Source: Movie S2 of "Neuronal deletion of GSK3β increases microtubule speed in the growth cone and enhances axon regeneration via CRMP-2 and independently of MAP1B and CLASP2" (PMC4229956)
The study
The authors examine how the kinase GSK3β and its substrates, including the microtubule-interacting protein CRMP-2, relate to microtubule behaviour and axon growth in adult dorsal root ganglion (DRG) sensory neurons. A "conditioned" neuron (CL) comes from an animal whose sciatic nerve was cut one week before the ganglia were removed; a naïve neuron comes from an uninjured animal.

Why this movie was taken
It is an extended recording, made to follow microtubule growth and the axon itself together. Cultured rat DRG neurons express EB3-GFP (shown in grey), which accumulates at the tips of growing microtubules as moving spots ("comets"). Three panels, left to right: naïve; CL; CL + T/D-CRMP2, a conditioned neuron also expressing CRMP-2 with threonine 514 changed to aspartate to mimic phosphorylation. Spinning disk confocal, one frame per 5 s, total 770 s, played 75x faster. No printed clock. Scale bar 5 µm.

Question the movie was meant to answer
How do the EB3 spots move, and does the axon change in length or shape over the recording, in each of the three conditions?

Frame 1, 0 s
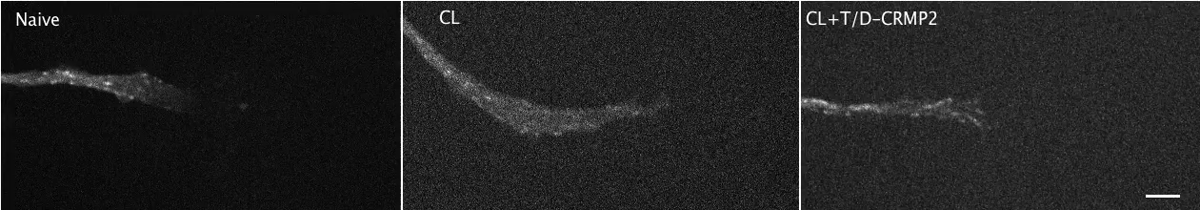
Each panel shows the end of an adult sensory axon, where a microtubule bundle in the shaft reaches the growth cone. In axons generally, most microtubules point their growing plus ends toward the tip. EB3 binds the newly added, GTP-like tubulin there and leaves as the lattice matures, so a comet marks a microtubule that is growing, and its disappearance usually means a pause or shrinkage. Actin and the membrane, both unlabelled here, set the true leading edge, which may lie beyond the EB3 signal. CRMP-2 binds tubulin and promotes assembly; phosphorylation at threonine 514 by GSK3β, after priming, weakens that binding. The T/D mutant therefore asks whether mimicking this phosphorylation alters microtubule growth and axon extension in a conditioned neuron.

At the start, the naïve axon carries bright puncta along its shaft and fades into a broader, dim tip. The conditioned axon curves, widens and then tapers to a faint end; its EB3 is mostly diffuse, with few distinct spots, though weak signal over noise could hide comets. In the T/D-CRMP2 axon, short streaks reach the end and splay apart, suggesting plus ends fanning into the growth cone. Comet direction, speed and axon advance cannot be judged from one frame.

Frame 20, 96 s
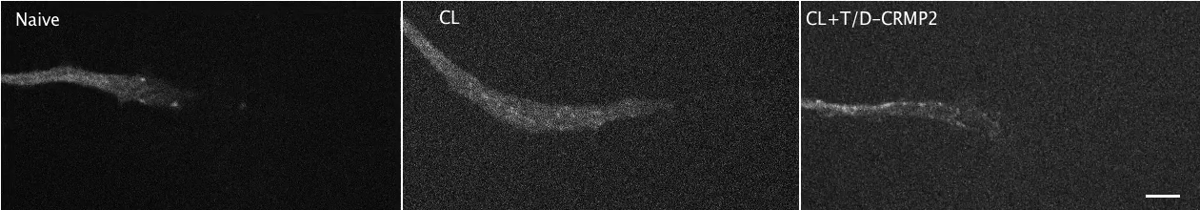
Microtubules grow in an ordered stream in the two conditioned axons but in both directions in the naïve one. In the conditioned and T/D-CRMP2 axons, roughly four in five comet movements run toward the tip, mostly at about 0.15 µm/s, as expected if nearly all plus ends point outward; in adult mouse DRG growth cones, 82–88% of comets run forward (PMC6056669). In the naïve shaft, rearward comets are at least as common as forward ones: one slides back along the shaft margin at about 0.15 µm/s between 10 and 30 s, and a fine side projection then stands near where it stopped. In the naïve growth cone most comets still run forward. Some naïve microtubules may have folded back, or may point the wrong way; EB3 alone cannot say which.

Only the T/D-CRMP2 axon's EB3-filled end shifts clearly. It reaches about 2 µm farther within the first 30 s, then stalls, and its initial fork gives way to a single end bent to one side. Some plus ends probably explored the growth cone and stopped while others persisted; the membrane is unlabelled, so this may be probing rather than advance.

The naïve axon holds its length, and the conditioned axon gains at most about 1 µm.

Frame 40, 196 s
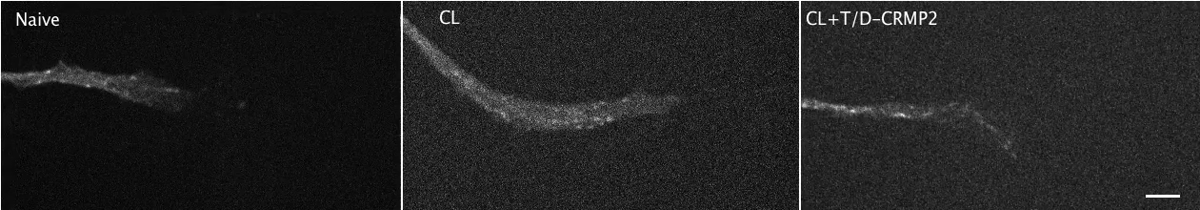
The T/D-CRMP2 axon concentrates its growing plus ends into one path. Its short side arm returns by about 116 s, so the fork recurs, and it carries distinct EB3 spots at 131 s before fading by about 200 s. The other arm lengthens into a thin, angled process that ends about 3 µm beyond its 96 s position. Its shaft hardly shifts, so this looks like selective microtubule invasion of one side of the growth cone, probably an early turn; without a membrane label, net axon extension is unproven.

The conditioned axon reaches 1–1.5 µm farther, mostly by about 150 s, while its faint end becomes blunter by 196 s. Its comets still stream almost entirely toward the tip, so the bundle keeps a uniform polarity around the curve. Spots are somewhat commoner along the outer side of the curve than along the inner side, but no more so than before, so there is no new recruitment to that edge.

The naïve axon still mixes forward and rearward comets in its shaft, and its tip does not advance, although comets there run mainly forward at roughly 0.1 µm/s. Microtubule growth alone is therefore not lengthening it.

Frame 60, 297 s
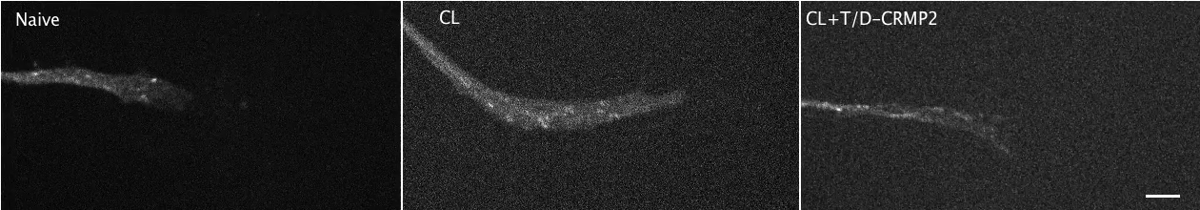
The T/D-CRMP2 axon redistributes its growing microtubules without gaining ground. The arm that looked like a selected path does not stay exclusive: a second strand of EB3 spots runs beside it by 247 s, the two separate clearly at 262 s, and the sharp bend relaxes into a splayed, gently curved end. The far end stays within about 1 µm of its 196 s position, while comets in the shaft keep running toward it, so the earlier turn now looks more like repeated probing by dynamic plus ends than commitment to one direction.

The conditioned axon gains at most about 1 µm, as its end thins around 232–262 s and then blunts. More than nine in ten of its comet movements run toward the tip, so a steady supply of growing plus ends is not enough by itself to move the end. Bright clusters at 262 and 297 s occupy different places, probably several plus ends growing close together.

The naïve axon mixes directions again, with rearward comets common in its growth cone as well as its shaft, and it does not advance. A fine side projection from its shaft, clear from 211 to 282 s, fades by 297 s, suggesting a transient filopodium-like protrusion; it carries faint EB3 at its end, but whether a microtubule entered it is unclear.

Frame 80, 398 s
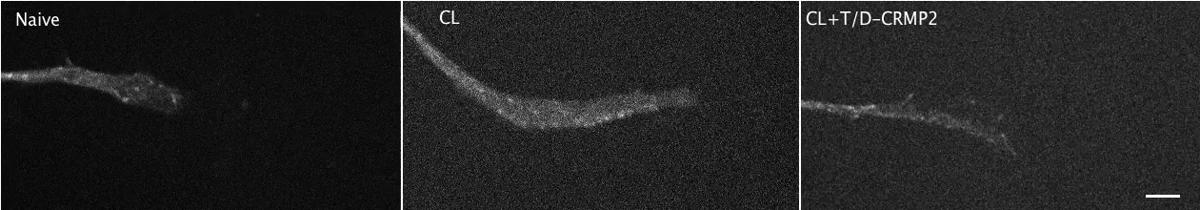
The conditioned axon now makes its clearest gain, and the order of events shows how. A faint lobe opens just ahead of the bright EB3-filled end at about 342–352 s, then brightens over the next 20–30 s, leaving the end about 2 µm farther and blunter. The growth cone probably spreads first, and microtubules and cytoplasm then fill the new space. Comets run mainly tipward throughout, with bright spots and streaks somewhat commoner along the outer side of the curve.

The T/D-CRMP2 axon keeps probing: its thin tip reaches about 2 µm beyond its 297 s position by 362 s, loses that gain by 382 s, then partly recovers. By 398 s short EB3-bearing spurs angle off its shaft, probably microtubules entering side protrusions or splaying from the bundle.

The naïve growth cone turns its microtubules aside or back. One bright comet runs about 5 µm rearward along the growth cone's edge toward the neck between 383 and 408 s, another sweeps sideways just behind the leading rim at 388–403 s, and a streak in the shaft slides toward the cell body at about 0.2 µm/s from 362 to 393 s. Meanwhile the faint tip draws back about 1 µm and rounds up, so plus ends may be curling along a rim they do not pass.

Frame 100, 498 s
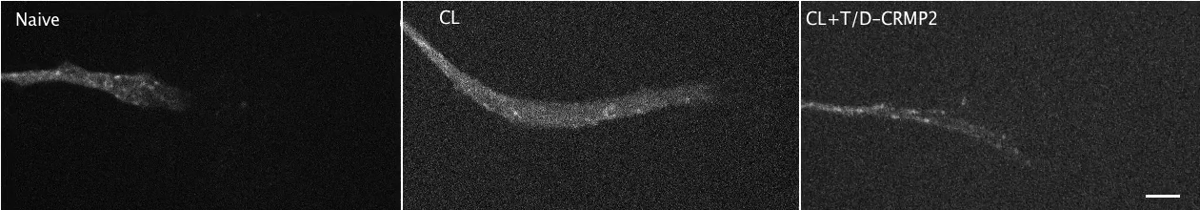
The conditioned axon keeps creeping forward while its comets continue to run mainly tipward. Its faint EB3-filled end gains roughly 2 µm, mostly by about 463 s, then nearly holds. Spots are commoner on the outer side of the curve at 398–413 s but afterwards appear on both margins, and extension continues without that bias, so growth along one edge is not what moves the end. A small ring-like cluster at 498 s may be several plus ends around an organelle, but one view cannot establish that.

The T/D-CRMP2 axon still advances unevenly: its thin end reaches about 2 µm farther by 433 s, thins and dips back, then recovers and slightly passes that point by 483–498 s. EB3-bearing spurs keep reappearing along one side, so plus ends probably continue to splay or probe side protrusions instead of staying bundled.

The naïve axon regains only part of the roughly 1 µm it lost. Its thin side projection disappears, but by 498 s a broader bulge has risen from the shaft margin at about the same place, so the axon is changing shape sideways without lengthening. Comets still run both ways in its shaft.

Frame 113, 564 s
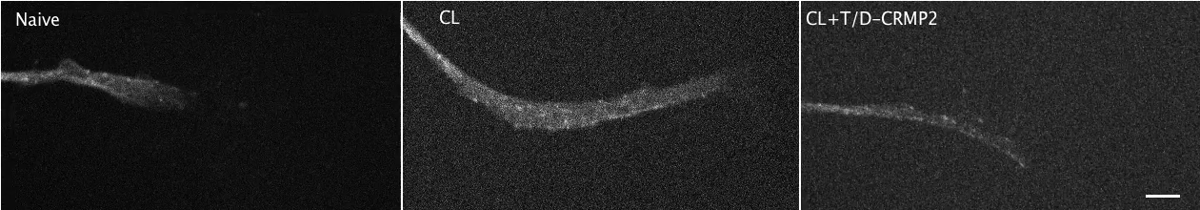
The conditioned growth cone spreads ahead of its microtubules. The EB3-filled axon creeps 2–3 µm farther and tilts slightly toward the inside of the curve; then, from about 549 s, a faint fan opens in front of the bright end and by 564 s reaches roughly 4–5 µm beyond it. The dim, broad shape suggests thin new growth cone carrying soluble EB3-GFP, with few growing plus ends inside it yet. Behind the fan, comets run tipward, with a bright streak along the outer margin by 559–564 s. The ring-like cluster is gone by 508 s, so it was probably a chance grouping of plus ends.

The T/D-CRMP2 axon stalls, its tip wavering within about 1 µm. Its EB3 alternates between a narrow bundle and splayed strands, and one side spur recurs in the same place at 498, 518, 533 and 564 s, where the short arm of the early fork had stood. Microtubules may be re-entering a lasting side protrusion, yet that probing brings no extension here.

The naïve axon regains the last of the length it lost but goes no farther. Its side bulge persists, and by 559 s a dark gap separates the EB3 strand in the bulge from the rest of the shaft, so part of the bundle has probably bowed out sideways.

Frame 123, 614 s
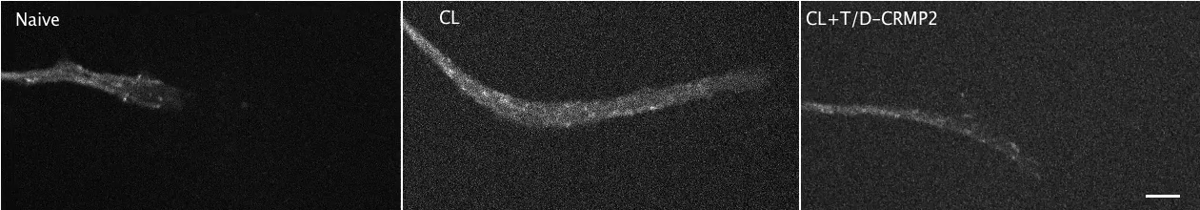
The conditioned axon fills the fan its growth cone had opened. The front of the fan moves ahead by about 3 µm by 574 s and a further 1 µm by 614 s. EB3 signal inside it rises steadily, so that the bright axon body advances about 6 µm, fastest between 574 and 594 s. By 604–614 s the fan has narrowed into a shaft nearly as bright as the axon behind it. The fan came first and the filling followed, so this is growth cone protrusion, then invasion by cytoplasm and microtubules, then consolidation, rather than a sudden jump of the whole axon.

One bright core comet farther back runs toward the tip from 564 to 579 s at about 0.27 µm/s, faster than most in this axon. Spots lie about equally on both margins, so no edge stands out as a guide. The outer bulge smooths and the wide region narrows slightly, as expected if the shaft consolidates.

The T/D-CRMP2 axon wavers, then sends a faint end about 2 µm farther by 614 s; its side spur recurs at the same site. The naïve axon keeps its side bulge and a steady number of EB3 spots, moving both ways, while its end draws back by about 1 µm.

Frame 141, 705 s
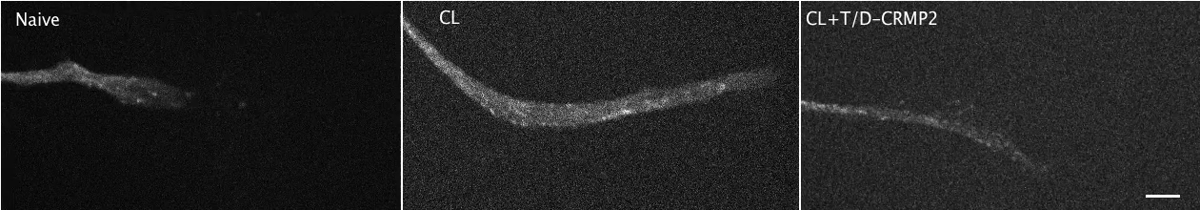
The conditioned axon returns to slow extension after filling its fan. Its faint EB3-filled end holds until about 654 s, then gains 1–1.5 µm and keeps that gain. No ground is lost, so the newly filled length has been consolidated. Its comets still run overwhelmingly toward the tip, while their place across the bundle changes continually, with core spots commonest around 614–644 s and both margins about equally occupied by 674–705 s. Direction is thus the steady feature of its microtubule growth, and position is not.

The T/D-CRMP2 axon gains little length, although its comets also run mainly tipward, at about 0.14 µm/s. Its EB3 separates into two strands by 644 s, the end broadens and draws aside at 659–674 s, then narrows again, so its microtubules probably keep splaying and regrouping. Tipward growth alone does not ensure advance.

The naïve axon regains the up to 1 µm it had lost but makes no clear net advance. Its shaft still carries similar numbers of forward and rearward comets, and its side bulge remains.

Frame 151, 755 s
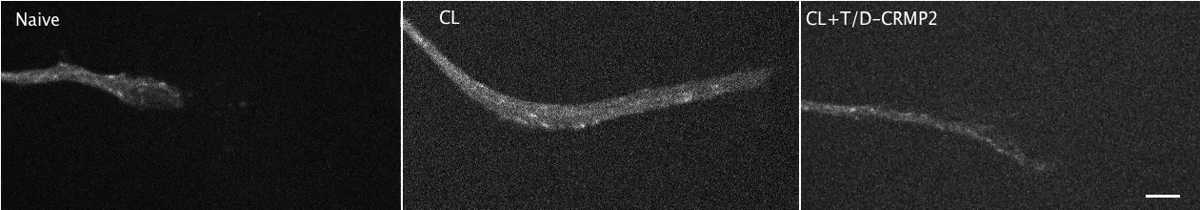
The conditioned axon stops extending while microtubules keep growing toward its tip. Its faint EB3-filled end holds or slips back by no more than about 1 µm, so most of the ground gained earlier is kept. Comet direction remains about nine in ten tipward during this pause, so outward microtubule growth is clearly not sufficient for extension. No fan opens ahead of the end now, which fits the idea that growth cone spreading has to come first.

The T/D-CRMP2 axon's tip bends aside from about 715 s, putting out a thin, faint process that reaches roughly 2 µm beyond the 705 s end by 725–745 s and is barely visible by 755 s. Faint EB3 strands still splay from its shaft, consistent with probing.

The naïve axon's comets run mainly forward in its growth cone for now, yet its end stays within about 1 µm, so rearward growth at a given moment cannot be the whole reason it fails to advance.

Across the recording so far, the conditioned end has moved farthest, about 16 µm. The T/D-CRMP2 end has also moved, about 10 µm and less steadily, and the naïve end has not; one axon per condition cannot establish the cause.

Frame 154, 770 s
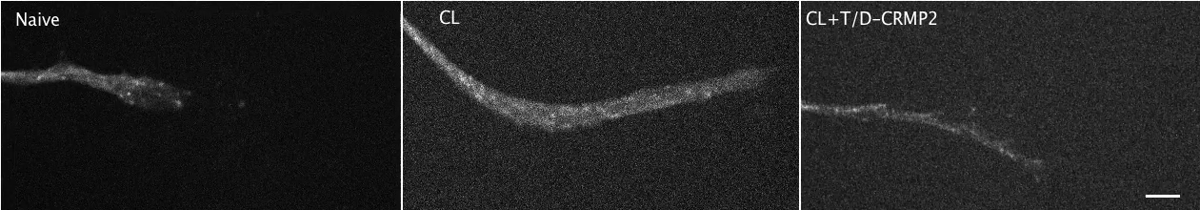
The conditioned axon ends the recording in a pause, with its microtubules still growing. Its EB3-filled end stays within about 1 µm. One bright comet on the outer margin of the curve seems to run toward the tip from 755 to 765 s at roughly 0.2–0.25 µm/s, assuming it is one spot, in keeping with the tipward stream seen throughout. By 770 s the outer-margin spots have dimmed, so that microtubule has probably paused or shrunk.

The naïve axon's comets change within a tip that stays put, and the side bulge on its shaft remains; a spot beyond the tip hardly moves, so it is probably not a comet. The T/D-CRMP2 axon loses the thin process it had sent sideways, so its EB3 reaches about 1.5 µm less far, and faint EB3 marks a side spur at 765–770 s, consistent with continued probing.

Overall, plus ends keep growing in all three axons. Those of the two conditioned axons run mostly tipward, and both axons gain ground, the T/D-CRMP2 axon less than the conditioned one; those of the naïve shaft run both ways, and that axon gains none. Ordered outward growth may help an axon use the space its growth cone opens, though one axon each cannot prove this.

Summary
Microtubules kept growing in all three axons, with EB3 marking their plus ends, but comet direction and outcome differed. In the naïve shaft, about as many comets ran toward the cell body as toward the tip; in its growth cone most ran forward, but some swept along the rim or turned back. Its end made no net advance from 0 to 770 s and became rounder, and a side bulge stood on its shaft from about 498 s. The conditioned axon sent almost all its comets tipward. It crept about 3 µm by 297 s and 7–8 µm by 498 s. A faint fan then opened 4–5 µm ahead of its end at 549–564 s and filled and narrowed into shaft by 614 s. Extension then slowed and paused, about 16 µm ahead. Its bend stayed in place, so length was added near the tip.

The T/D-CRMP2 axon also sent most comets tipward. It replaced its initial fork with a single end that curved aside, while strands kept splaying and regrouping. Its short gains and losses added up to about 10 µm of lasting displacement, smaller and less steady than the conditioned axon's.

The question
The movie answers this for these three axons. About 85–90% of comet movements ran tipward in the conditioned axon, at typically 0.15–0.2 µm/s, and just over 80% in the T/D-CRMP2 axon, at about 0.14 µm/s. Forward comets in the naïve growth cone ran at about 0.11–0.14 µm/s, but forward and rearward movement was nearly balanced in the naïve shaft. The forward shares in the two conditioned axons match the 82–88% reported for adult mouse DRG growth cones (PMC6056669); the naïve shaft is unusual, and the naïve axon in the paper's faster companion movie has mainly tipward comets, so mixed direction may belong to this axon rather than to naïve neurons. The speed differences are small for 5 s sampling, and lifetimes are too short to compare. The naïve end stays put and rounds, the conditioned end advances about 16 µm, and the T/D-CRMP2 end advances about 10 µm while bending. These are EB3-filled ends; without a membrane label the true leading edges are unknown, and one axon each cannot establish CRMP-2's effect.

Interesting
1. The conditioned axon advanced by spreading first and filling afterwards: clearly at 549–614 s, and on a smaller scale at 342–372 s. I am fairly sure of the order, because the fan is visible before EB3 rises inside it; that it is growth cone membrane is an inference. Imaging EB3 with membrane and actin labels would test whether every advance follows this sequence and whether the T/D-CRMP2 axon fails to fill its protrusions.

2. The T/D-CRMP2 spur at 498–624 s stood where the short arm of the fork had been during the first 200 s, after a largely quiet gap from about 300 to 460 s, while the tip moved on. It may be a remnant of that arm, held by adhesion and re-entered by microtubules. I am fairly sure of the shared site; later spurs, as at 770 s, arose a few micrometres away. Actin and paxillin labels would show whether an adherent protrusion persists.

3. The naïve axon's comets ran rearward, and some curled inside the rim (383–408 s) as the end rounded. Microtubules may fail to enter the periphery, perhaps because actin flow turns them back; the bowed-out strand in the shaft bulge hints at looping. I am fairly sure of the rearward movement, but confidence in the cause is low. In other neurons, microtubule looping goes with growth cone pausing (PMC4485311). Imaging actin and tubulin with EB3, then mildly inhibiting myosin II, would test whether comets straighten and extension resumes.

